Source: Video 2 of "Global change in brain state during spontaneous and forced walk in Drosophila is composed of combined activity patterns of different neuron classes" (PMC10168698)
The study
The authors fix the head of an adult female fly to a holder, open the back of the head capsule, leave the legs free on a small ball, and record calcium across the whole brain by fast light field microscopy while infrared cameras film the behaviour. They compare different neuron classes and spontaneous with forced walking.

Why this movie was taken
It is the example for dopaminergic neurons, which express a GCaMP calcium sensor (brighter when calcium rises) under TH/DDC-Gal4. The methods describe summary movies that combine behaviour with a maximum projection of the brain volume as ΔF/F (change relative to average signal). From the frames, left is the fly on its ball and right is the brain projection, in grey; no labels are printed. The movie is accelerated; the recording rate, real duration, scale, exact GCaMP version and type of ball are not given for it. Many frames are repeats (about 455 distinct of 1819).

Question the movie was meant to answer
Does calcium in dopaminergic neurons change with what the fly is doing, and if so when, where and in which direction?

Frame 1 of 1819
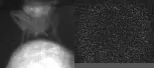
A head-fixed female fly stands with her legs free on a ball, so she can walk while her brain is imaged through the opened head capsule. Her dopaminergic neurons carry GCaMP under TH/DDC-Gal4, a driver combination that in other work also includes some serotonergic cells. When these neurons fire, calcium enters through voltage-gated channels and the sensor brightens, so the signal tracks activity rather than released dopamine. From other studies, a few clusters of such cells send widely branching axons into the mushroom bodies, central complex and surrounding neuropils, where dopamine acts mostly through G-protein-coupled receptors to adjust learning, arousal and locomotion. Some of these neurons are also known to change their activity with movement. The experiment asks whether walking or other behaviour engages them, and whether they respond together or region by region, rising or falling.

At present the fly's legs reach down to the ball, but a single frame cannot tell whether she is standing or stepping. No lobe or tract stands out in her brain; the projection is fine speckle, probably mostly noise. Because ΔF/F is relative to average, this means the dopaminergic neurons show no resolvable departure from their mean, not that they are silent.

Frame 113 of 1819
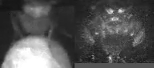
The dopaminergic neurons go from isolated, local activity to a brain-wide calcium rise as the fly goes from standing to moving her legs and turning the ball, most likely walking. While her stance barely changes, only small, mostly paired dorsal sites brighten and fade, perhaps mushroom body or dorsal protocerebral arbors firing on their own. Her legs then reposition while most of the brain stays near its average; soon after, the ball's surface shows a new pattern and diffuse signal fills the central neuropil. By now it is stronger, with a midline spot, possibly central complex, and symmetrical lateral regions, possibly optic lobe and perhaps serotonergic.

Such breadth suggests a shared drive, from walking circuits, leg feedback or arousal, though the sampling cannot show which leads. Brain movement could produce some sharp dorsal and ventral spots, but less easily the bilateral neuropil rise. A maximum projection also tends to hide decreases, so some neurons may be inhibited.

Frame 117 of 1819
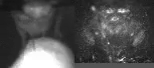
The dopaminergic neurons stay broadly active while the fly keeps working her legs. Over these few frames the legs on both sides take new positions, and the ball both shows a different surface and shifts sideways beneath her, so she is pushing it as well as probably turning it. The calcium rise persists across the central neuropil and, somewhat weaker, in both lateral regions. This fits sustained drive during movement, though slow calcium clearance and sensor decay could also bridge brief pauses in firing.

The pattern is not uniform: the paired dorsal sites spread sideways, and a separate dorsolateral spot brightens on one side only, perhaps from local recruitment. The midline spot now looks ring-like, but at this resolution that does not identify it as the ellipsoid body. Vigorous pushing can also shift the brain, which may explain some of these sharp changes, especially the streaks at the ventral edge, better than it explains the lasting diffuse signal.

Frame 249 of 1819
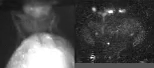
The dopaminergic neurons leave their movement state, fire sparsely while the fly stands, then are broadly recruited again as she moves. With her legs nearly still, the central neuropil fades and becomes darker than its surroundings. This is probably the loss of movement-related drive rather than active inhibition, because the ΔF/F average includes active periods.

Activity does not stop at rest. One dorsal site stays bright for part of this phase, and a forked process lights up on one side, running from the dorsal brain toward the ventral midline, then fades. That shape suggests a single neuron firing independently of movement.

As her legs reposition and the ball shifts, diffuse calcium returns bilaterally within the same few frames, still weaker than before. A mirror-image forked process now appears on the opposite side, together with the one-sided dorsolateral spot and a small spot near the ventral midline. The spots lie at the two ends of this process, so all three are probably one neuron, the partner of the first, firing at movement onset. Its spot also brightened in the first bout, which could reflect recruitment by movement or coincidence. The midline ring does not return.

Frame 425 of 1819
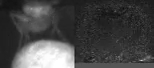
The dopaminergic neurons reach a second brain-wide calcium peak as the fly moves, after a brief dip within the same bout, then fall back to rest. While her legs reposition and the ball shifts, both halves of the central neuropil and both lateral regions brighten together, repeating the first bout and supporting a shared movement-related drive. The dorsolateral spot of the second forked neuron instead fades as the later peak builds, then flares once more with its near-midline end as she settles, so this cell does not simply follow the shared signal.

Once her stance steadies, the diffuse signal is lost and the central neuropil sinks below its surroundings, as drive ends and calcium is cleared. Paired dorsal sites, bright during movement, also drop below average. The first forked neuron then fires alone and briefly, and later a matched dorsal pair brightens while she stands. Such bilateral firing at rest suggests common input unrelated to walking, perhaps internal state.

By now a foreleg and the ball have shifted slightly without a clear global rise, so a small adjustment may be insufficient, or the response may still be coming.

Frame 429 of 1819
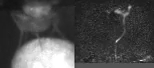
A single dopaminergic-line neuron, or a tight bundle, now fires strongly while the rest of the population shows no brain-wide rise. Calcium fills a forked dorsal arbor on one side, a neurite descending from it and curving toward the midline, and a faint ventral extension. All of it appears in this short step, so spikes probably invaded the whole cell and opened calcium channels along it, too fast here to show where they began. The clean, continuous shape without a dark twin argues against brain movement. The path could link dorsal protocerebrum with the ventral brain, but does not identify the cell.

Meanwhile the fly sets a leg across the ball, whose surface pattern and position change. Firing at rest alone made me call this kind of neuron movement-independent; that now looks too firm, since it can also fire around a step. The lack of diffuse signal shows that one cell's burst can be separate from the shared response, or that the response has yet to build.

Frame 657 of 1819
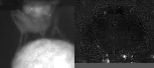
The fly settles into rest and the shared dopaminergic activity stays low, but single neurons keep firing in brief bursts. The leg adjustment brings only a small, short bilateral rise, roughly a fifth of a full bout in the central neuropil and less in the lateral crescents, which is gone once her legs settle. So weak movement may recruit the shared response weakly rather than not at all. The central neuropil then stays below its average, as expected without movement drive. The forked neuron's calcium clears, leaving its dorsal arbor darker than average, probably because that average includes its bursts.

Its mirror partner then fires in two episodes, brightening its dorsal arbor, dorsolateral tip, neurite and the spot near the midline. After that, the first neuron's arbor and midline-directed neurite light up again, and matched dorsal pairs flash in between. Bursts on alternate sides without stepping suggest separate inputs or intrinsic excitability rather than a common command. They also put movement-independent firing back in favour, so the earlier burst around a step may have been coincidence.

The ventral spots persist while the dorsal bursts come and go: perhaps sustained activity, or a small brain displacement at the edge.

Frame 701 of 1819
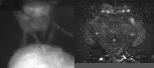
The dopaminergic neurons first fire as a dorsal, two-sided group while the fly stands still, then join a third brain-wide rise as she moves vigorously. At rest, an oblong dorsolateral site lights up on one side with a dorsal site near it. It lies opposite the forked neuron's dorsolateral tip seen earlier, so it is a separate cell group. Arbors on both sides of the dorsal brain and a midline spot follow, perhaps in the mushroom bodies or superior protocerebrum, and the dorsal signal is already weakening before her legs move. It could reflect preparation or rising arousal, but earlier bursts at rest led to no movement, so coincidence remains possible.

The central neuropil also creeps up slightly in this phase, by about a seventh of a full response. The steep rise comes in the same few frames in which she displaces the ball and then extends a leg clear of it, filling the central neuropil and both lateral regions. The main response therefore coincides with movement, though a small part may precede it. The oblong site spans both phases, so it is not tied to movement alone. The sharp dorsal row and ventral streaks may partly reflect brain displacement.

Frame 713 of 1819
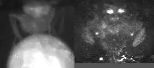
The dopaminergic neurons build the third brain-wide response as the fly keeps working her legs and turning and lifting the ball. Calcium climbs gradually through the central neuropil and both crescent-shaped lateral regions, probably optic lobe. Such a build-up during continuing movement fits sustained drive, with calcium and sensor signal accumulating, rather than one synchronous burst at onset.

Local groups follow their own course. The one-sided oblong dorsolateral site fades early while the shared signal grows, so its firing is clearly separable from that drive. A mirrored pair of spots beside the central neuropil strengthens, suggesting matched neurons on both sides receive common input. At the end of this rise, the dorsal row gives way abruptly to two intense sites flanking the midline as its outer ends dim, and a ring-like structure returns just below them, possibly ellipsoid body or mushroom body lobe tips. Sideways brain displacement explains this poorly, because the paired spots beside the neuropil stay in place; a change in which dorsal neurons are active is more likely. The ventral streaks barely change, so they do not track the growing response.

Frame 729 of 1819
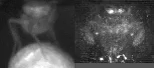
The dopaminergic neurons hold their broad response while the fly keeps moving, but its regional composition changes. Her legs take new positions throughout, one briefly reaching out to the side, and she pushes the ball progressively away from her body. Diffuse calcium persists across the central neuropil and spreads toward the ventral midline, as expected if movement-related drive continues.

Other sites do not simply follow movement. The midline ring brightens first, then fades and is lost while she is still working her legs. The paired spots beside the central neuropil and the lateral crescents also weaken, and the two intense dorsal sites dim later, one more than the other. Probably these groups receive additional, briefer inputs, or adapt faster than the neurons supplying the central signal.

The ventral streaks now change shape abruptly, and fine speckle increases during this pushing; brain displacement could cause both and exaggerate the ventral spread, but explains the ring's stepwise fading less well.

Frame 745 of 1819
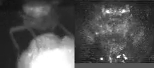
The dopaminergic neurons stay engaged while the fly keeps walking, but the broad response peaks and starts to ease before she stops. Her legs change position throughout and the ball turns beneath her. Its notched outline shows that the ball is uneven, so some of what I called pushing or lifting may simply have been rotation.

A mirrored pair of oblique dorsolateral sites brightens as central calcium strengthens, then fades within the bout, again suggesting common but brief input to matched neurons. The lateral crescents stay clear at first, then dim on both sides, and one of the paired spots beside the central neuropil is lost while its partner persists. Because stepping continues, drive may depend on speed, effort or arousal rather than movement alone; adaptation is another possibility.

The dorsal row instead evens out across the midline and widens late. Brain displacement could contribute there, but the ventral streaks barely shift, so it explains the bilateral dimming poorly.

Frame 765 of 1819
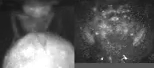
The dopaminergic neurons switch between two spatial patterns during the fly's continuing struggle or walk, so the response has not simply been easing. While the ball sits off to one side and she lifts and stretches her legs clear of it, the paired dorsal sites intensify, a forked signal appears at the ventral midline, and the lateral crescents weaken by about a third. As her legs come back down and the ball centres beneath her, this reverses: dorsal and ventral signals fade, both crescents and the central neuropil brighten, and the paired lateral spots and ring-like midline site return.

That recovery argues against adaptation as the reason these regions dimmed earlier. Nor does the shared drive just follow effort, because her largest leg movements coincide with the weakest crescents. One possibility is that different dopaminergic groups are engaged by different actions, such as pushing versus stepping. Straining could also tilt or shift the brain in depth. A lasting sideways shift is unlikely, since the paired lateral spots reappear exactly where they were. The diffuse central signal persists through both patterns, making it the safer sign of shared movement-related drive.

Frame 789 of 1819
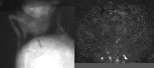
The dopaminergic neurons lose their third brain-wide response as the fly's movement subsides. At first she is still shifting her legs and displacing the ball, and the central neuropil, both lateral crescents and the midline ring all stay bright, while the dorsal row above the ring fades early. As her legs take up a more constant, splayed posture, the shared signal declines smoothly on both sides until only speckle remains. A gradual, parallel fall is what withdrawal of a common drive would give, with calcium pumped out and the sensor unbinding it; brain displacement would hardly produce it.

The ring and its flanking spots remain prominent while the crescents and central signal are already weakening, so that group probably receives somewhat separate input. By the end the ball is nearly still and only a dark line across it, probably a foreleg, keeps changing position, so moving one leg is not enough to sustain the response. The ventral spots remain bright throughout, making them poor indicators of this shared activity.

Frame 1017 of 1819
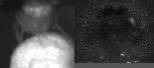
The dopaminergic neurons return to rest, fire in local bursts, go through a weaker shared response, then return to local bursts. As the fly holds her splayed posture with the ball still and only a foreleg moving, a matched dorsal pair fires and the central neuropil drops below average. The second forked neuron then fires from its dorsal arbor to a bright point near the midline while the mirror arbor stays dark, which again shows that the two sides can be driven independently.

Her legs next reposition and the ball shifts while the central neuropil is still dark; the diffuse rise on both sides builds over the following frames and fades as she settles. This fourth coupling supports movement-related drive, here with most of the calcium rise after the first leg movement. It lasts about as long as the first bout but is weaker, so brevity does not explain its size. The second forked neuron fires again within it.

While she stands in the new stance, the first forked neuron fires strongly and repeatedly from arbor to midline. Dorsal sites elsewhere fall below average, and the oblong dorsolateral site then lights up alone, confirming that it can fire without walking. The ventral spots fade and rearrange, consistent with a small brain shift.

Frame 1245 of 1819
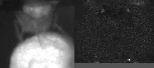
The fly stays at rest, and the dopaminergic neurons show no brain-wide response, only brief local bursts. Her legs and the ball hold nearly the same position throughout. The oblong dorsolateral site goes quiet and the second forked neuron fires, from its dorsal arbor to its near-midline end. A mirrored pair of outer dorsal sites then fires intensely, with weaker signal reaching from each toward the midline. Such matched firing suggests common input to bilateral neurons, and it shows that strong activity in this outer pair need not accompany walking, so its brightening during bouts is poor evidence of movement drive.

The pair fades, and the second forked neuron fires at least twice more, once with its whole neurite visible, joined by dorsal sites across the midline. The first neuron stays almost silent, so the two partners can differ in burst rate over long periods. Weaker dorsal and midline signals come next, then the faint pair again: paired and one-sided firing alternate without stepping.

The central neuropil loses its dark contrast without any obvious activation. If the ΔF/F baseline is a moving average, prolonged rest would do this, consistent with the earlier darkness being lost drive.

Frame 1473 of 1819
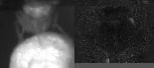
The fly stays at rest while her dopaminergic neurons fire in changing local combinations, with no brain-wide rise. First the second forked neuron fires very strongly, its dorsolateral tip, dorsal arbor, neurite and near-midline end all bright, while its partner is dark. A matched pair of oblique dorsolateral sites follows faintly. The first forked neuron then fires weakly, together with dorsal sites on both sides.

Later a continuous dorsal arc lights up across the midline and passes within a few frames into another burst of the second neuron, as the opposite dorsal brain goes dark. The partners thus sometimes fire close together and sometimes alone, as expected if they share some input but are also driven separately. A pair of sites flanking the dorsal midline fires next. Her posture is unchanged throughout, so even broad bilateral groups can be recruited without walking, probably by shared input or internal state.

Late on, the familiar oblong dorsolateral site lights up alone. The central neuropil darkens again without a preceding bout. That complicates my lost-drive explanation: calcium may truly have fallen, or the ΔF/F average may include activity still to come. The growing ventral streak could reflect slight brain movement.

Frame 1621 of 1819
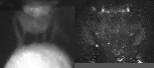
The dopaminergic neurons pass from local firing at rest into a fifth brain-wide response as the fly moves again. While her legs and the ball hold still, the oblong dorsolateral site peaks together with the second forked neuron, which lies on the other side and lights up from dorsal arbor to its near-midline end. Both fade, a single dorsal site on the forked neuron's side stays bright, and the oblong site then fires a second time without that neuron. These cells clearly follow different time courses without stepping.

By now her legs have straightened and the ball sits lower, so she is pushing or walking. Within the few frames in which the posture changes, diffuse calcium fills the central neuropil and both lateral crescents, and the paired spots beside the neuropil and the dorsal row return, again supporting shared movement-related drive. That this bout follows the unexplained central darkening fits a ΔF/F average that includes upcoming activity.

A ventrolateral spot and a ventral-edge streak brighten before the posture changes and persist into the bout. They could be early activity, but slow brain displacement is at least as likely. The dorsal row's sharp edges may also partly reflect displacement, unlike the bilateral diffuse rise.

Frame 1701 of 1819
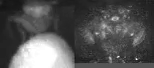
The dopaminergic neurons' fifth response waxes and wanes in pulses rather than holding one level. As the fly takes up new leg positions and displaces the ball, the central neuropil and both crescents brighten, lose about half their rise, brighten more strongly with the paired spots, fall again while her legs are splayed, and return as the ball rises close beneath her. Both troughs come as her legs and the ball slow, and the signal recovers when movement resumes. Drive therefore probably follows the vigour or rhythm of movement here, with calcium partly cleared in each lull. The central signal never returns to its resting level, so some drive, or calcium not yet removed, bridges the pauses.

Beside the midline, one side stays brighter through the first trough and the next pulse, then the other through the second trough. On that second side, the dorsal arbor and near-midline end of the second forked neuron light up, so its burst probably supplies part of the asymmetry. Turning or uneven leg effort could supply the rest, but direction cannot be read from these views. At the last rise, the midline ring returns as the dorsal row breaks up, as happened before; separate groups or brain tilt could explain that swap.

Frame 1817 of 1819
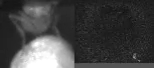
The dopaminergic neurons lose their fifth brain-wide response and return to rest as the fly stops moving. Once her legs settle and the ball steadies, the midline ring, paired lateral spots, crescents and central signal all fade together, as expected if the shared drive ends and calcium is cleared.

The regions then undershoot in sequence: the paired dorsal sites fall below average first, the central neuropil somewhat later, suggesting different decay or input. Without any new bout, both drift back toward average, which favours a moving ΔF/F baseline over active inhibition.

Local firing is now sparse. A small spot near the ventral midline and a dorsolateral spot glow weakly, more than once together. They match the two ends of the second forked neuron, so it is probably still firing faintly while she stands. A matched pair flanking the dorsal midline also fires once. The ventrolateral spot persists and changes shape without stepping, so slow brain displacement remains likely there.

Across five bouts, then, movement accompanies a broad, bilateral calcium rise, while individual groups also fire at rest. The rise begins within a few frames of movement and mostly lags it slightly, but with a slow sensor this does not show which neurons fire first.

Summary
Dopaminergic neurons (with some serotonergic cells in this driver) have branching arbors through much of the fly brain, and GCaMP reports their calcium, not dopamine release. Real time is not given, so times are frame numbers. Two kinds of activity appeared. During leg movement, calcium rose broadly on both sides of the central neuropil and in the lateral crescents, probably optic lobe. This happened in five bouts: about 81–125, 245–305, 697–789, 885–940 (weaker) and 1617–1713. The third bout built up gradually. In the fifth, the signal fell by about half when movement slowed and recovered when it resumed. All faded as movement stopped, as expected when a shared drive ends and calcium is cleared. At rest the broad signal was absent, but two mirror-image forked neurons, a one-sided oblong dorsolateral site and matched dorsal pairs kept firing briefly. Walking circuits, leg feedback or arousal could supply the shared drive. In earlier light-field work, dopamine neurons also rose strongly and widely with walking, with little activity at rest outside the mushroom body area, and this two-driver line showed more background firing unrelated to behaviour (PMC6395010).

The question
Largely answered for this fly. Dopaminergic calcium changes with behaviour: movement accompanies a broad, bilateral increase, absent at rest at 1245 and 1817. The most consistent region is the central neuropil, then the crescents; dorsal sites, the midline ring and paired spots vary within and between bouts. Small leg adjustments (about 413–449) brought only a small, brief rise, about a fifth of a bout, and moving one foreleg on a still ball (789–877) did not sustain the signal. No brain region clearly fell as movement began; drops below average occurred mainly at rest and may come from the ΔF/F baseline, while a maximum projection can hide inhibition. In the paper's serotonergic (Trh) example, by contrast, paired lateral regions tended to fall with movement, so a uniform rise is not simply what movement does to any recording. Calcium began rising within a few frames of movement and followed it best with a lag of about 4–8 frames. Sensor delay could produce that lag, and a slight rise preceded the third bout, so the order of neural activity is unresolved. One fly, with walking and pushing mixed, cannot establish cause or generality.

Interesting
1. Two mirror-image forked neurons, or tight bundles, each lit up repeatedly from dorsal arbor to near the midline: one for example at 181, 357, 429, 621 and 985, the other at 549, 861, 1165, 1261, 1365 and 1489. They mostly fired alone and mostly at rest. This suggests independent inputs or intrinsic bursting. Confidence is high for separate firing, low for cell identity. Sparse split-Gal4 labelling with patch recording could test it.

2. An outer pair of dorsal sites fired without stepping (for example 237, 389, 805, 1053), as did an arc across the midline (1361). Shared input or internal state could drive them. Confidence is moderate, because small movements may be missed. High-speed filming of legs, proboscis and abdomen, with arousal manipulated, could test this.

3. Within one bout, dorsal and ventral sites alternated with the crescents and midline ring (745–765), and the crescents were weakest when the legs moved most. Different actions, such as pushing and stepping, may engage different groups. Confidence is low to moderate: the paired lateral spots returned to the same place, which makes a lasting sideways shift unlikely, but a tilt or shift in depth remains possible. A calcium-insensitive reference fluorophore, three-dimensional registration and leg tracking could separate these.

